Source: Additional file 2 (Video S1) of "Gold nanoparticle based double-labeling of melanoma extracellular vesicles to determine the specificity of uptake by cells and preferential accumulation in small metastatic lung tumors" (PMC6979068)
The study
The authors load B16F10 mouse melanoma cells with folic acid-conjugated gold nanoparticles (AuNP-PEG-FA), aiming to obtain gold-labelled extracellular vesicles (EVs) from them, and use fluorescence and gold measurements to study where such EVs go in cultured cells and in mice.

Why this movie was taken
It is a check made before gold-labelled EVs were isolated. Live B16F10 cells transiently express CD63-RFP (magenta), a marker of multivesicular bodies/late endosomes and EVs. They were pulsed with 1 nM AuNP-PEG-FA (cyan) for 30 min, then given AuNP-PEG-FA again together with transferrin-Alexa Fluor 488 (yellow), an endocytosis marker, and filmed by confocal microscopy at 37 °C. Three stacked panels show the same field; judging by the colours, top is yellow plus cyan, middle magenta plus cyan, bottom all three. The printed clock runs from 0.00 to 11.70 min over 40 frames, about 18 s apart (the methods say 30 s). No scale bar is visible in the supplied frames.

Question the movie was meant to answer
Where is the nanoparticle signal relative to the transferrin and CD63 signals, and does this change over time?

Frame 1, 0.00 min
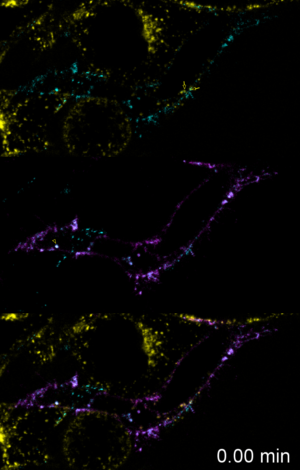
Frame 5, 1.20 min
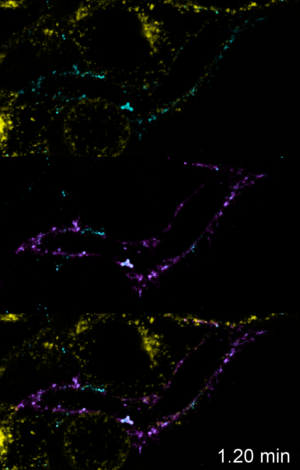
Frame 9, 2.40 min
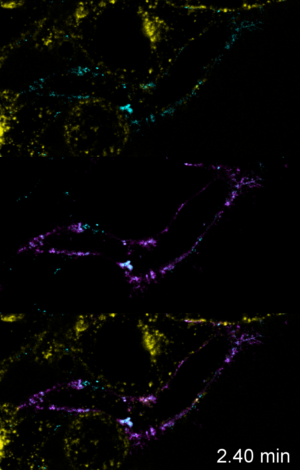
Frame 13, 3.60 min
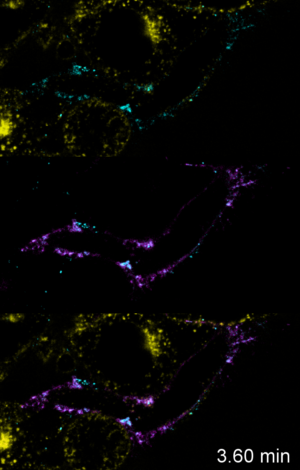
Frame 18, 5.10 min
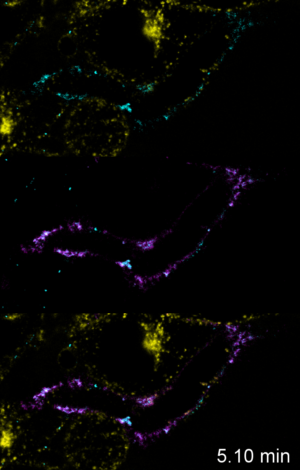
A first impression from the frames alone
Gold is strongly enriched on the one visible CD63-RFP expresser. Frames: gold follows the CD63-positive outline from the start, while neighbours with abundant transferrin have only scattered gold puncta. CD63-free gold puncta and the variable gold-to-CD63 ratio argue against bleed-through as the sole cause. Inference: CD63 expression or transfection stress might increase particle binding or retention, folate receptor levels might differ between cells, or transfection reagent might hold particles at the surface. If so, using CD63-RFP as the reporter could bias where gold appears to go. Only one clear expresser is seen.

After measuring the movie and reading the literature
Gold on CD63 cell: bleed-through suspected, not proven
In all 39 frames measured, the "gold" colour is stronger on the one cell carrying the red CD63 marker, but most of it follows the red signal pixel by pixel, and the spots that clearly are not red spill-over are no denser there than on two of four neighbouring areas.

The control that would decide this, a CD63-RFP cell without gold, is not available, so the cause below is inferred.

The first reader saw correctly that gold colour sits on the one CD63-RFP cell. Its footprint exceeds the transferrin-labelled surroundings in 39 of 39 frames, 12.8-fold overall. This is one cell in one field.

Is it more gold, or red light? Gold and CD63 were read from separate panels. Of 20,293 bright CD63 pixels, only 0.1% lack gold; for bright transferrin pixels 98% do. The coupling weakens with a one-frame lag or a few pixels' shift. Particles taken up in a short exposure should miss some CD63 structures, so an almost unbroken floor suggests spill-over of the red protein into the far-red detector. A shared top edge agrees: gold is 5.5-7.7 on CD63-positive pixels and about 0.1 or less on CD63-negative, transferrin-positive ones.

The reader argued that CD63-free puncta and a variable ratio exclude bleed-through as sole cause. That is reasonable: the ratio varies about twofold by region. But these puncta do not show enrichment. Gold-rich spots (more than 3x CD63) number 0.44 per 1000 pixels on the expresser and 0.50 in neighbours, higher on the expresser in 18 of 39 frames; two neighbour windows have more (0.85, 0.99) and two almost none. CD63-free spots are higher on the expresser in 9 of 39 frames.

Several measurements go against my reading. Looser cut-offs favour the expresser (1.5x: 32 of 39 frames; 1x: 38 of 39). Subtracting the CD63-linked curve leaves a 4- to 8-fold excess. The gold-to-CD63 ratio falls late, and a red patch over a saturated transferrin cluster has no gold at all; I read it as transferrin spill, but if it is RFP, bleed-through is in trouble. Real co-labelling could also give the floor. I therefore put bleed-through at about 60%.

The paper shows this field as evidence that gold reaches CD63 compartments. It lists a 633-nm laser for particles of about 13 nm absorbing near 520 nm; no reflectance mode, dye or no-gold control appears in the passages or supplement read. Published confocal reflectance of small gold used gold-free cells as baseline, and bleed-through is a known source of false colocalisation.

Conclusion: the pixel pattern is real. That CD63 expression or transfection raises gold binding is untested here and not supported. The same cells imaged without gold would decide it.

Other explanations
1. Real gold on or in this cell, in the same places as CD63 (about 25%). For: points (a)-(f) of the explanation, including 32 of 39 frames for >1.5x puncta. Against: gold under 99.9% of bright CD63 pixels after a short exposure; no excess of >3x or CD63-free puncta.
2. A subset of rival 1, about 10%: CD63 expression, transfection stress, folate-receptor difference or transfection reagent causes it. No evidence separates these; n=1 expresser. Cells were seeded after transfection and grown 46 h before gold, which makes leftover reagent less likely (inference).
3. Geometry: the expresser is seen mostly as edge and neighbours mostly as interior, so surface gold would look enriched. Probably contributes; the one shared top edge argues against it as the whole cause.
4. CD63-free puncta may be autofluorescent or pigmented organelles, not gold: open. Particles are about 13 nm, absorb near 520 nm and little at 633 nm; no dye or reflectance mode is stated in the passages read.
5. Display colour encoding creating the correlation: rejected, separate panels used.

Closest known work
PMC6886781 (opened, passages): bleed-through between labels gives false positives and complicates colocalisation. Same class of problem; no gold or CD63.
PMC4487928 (opened, passages): small gold in HeLa by confocal reflectance at 514 nm with gold-free cells as baseline and ICP-MS. Same aim, with the controls missing here; no CD63 reporter.
PMC5357795 (opened, passages): 10-nm gold with Alexa 633 shows no colocalisation of fluorescence and gold scattering. Same caution; differs as dye-labelled gold on glass.
PMC8289845 (opened, passages): CD63 in HeLa is mainly intracellular, only transiently at the plasma membrane; here CD63-RFP outlines the cell. No gold.
What is left as new: only the measurement on this movie. Four searches on CD63 overexpression or transfection altering particle uptake showed no matching result in titles and openings; this is not proof of absence.

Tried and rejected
Panel colour mixing. A floor common to all channel pairs: transferrin pairs lack it. Coincidental overlap of static outlines: shifts weaken the floor, though co-moving real labels would do the same. Bleaching kinetics as a test: unusable, frame means nearly constant. A uniform bleed-through ratio: not found. Interior of the expresser against neighbours: gold was lower inside (0.08-0.30 against 0.26-0.57), but the interior is small and may be mostly nucleus. The gold-free red patch as a decisive RFP control: ambiguous because transferrin is saturated there.

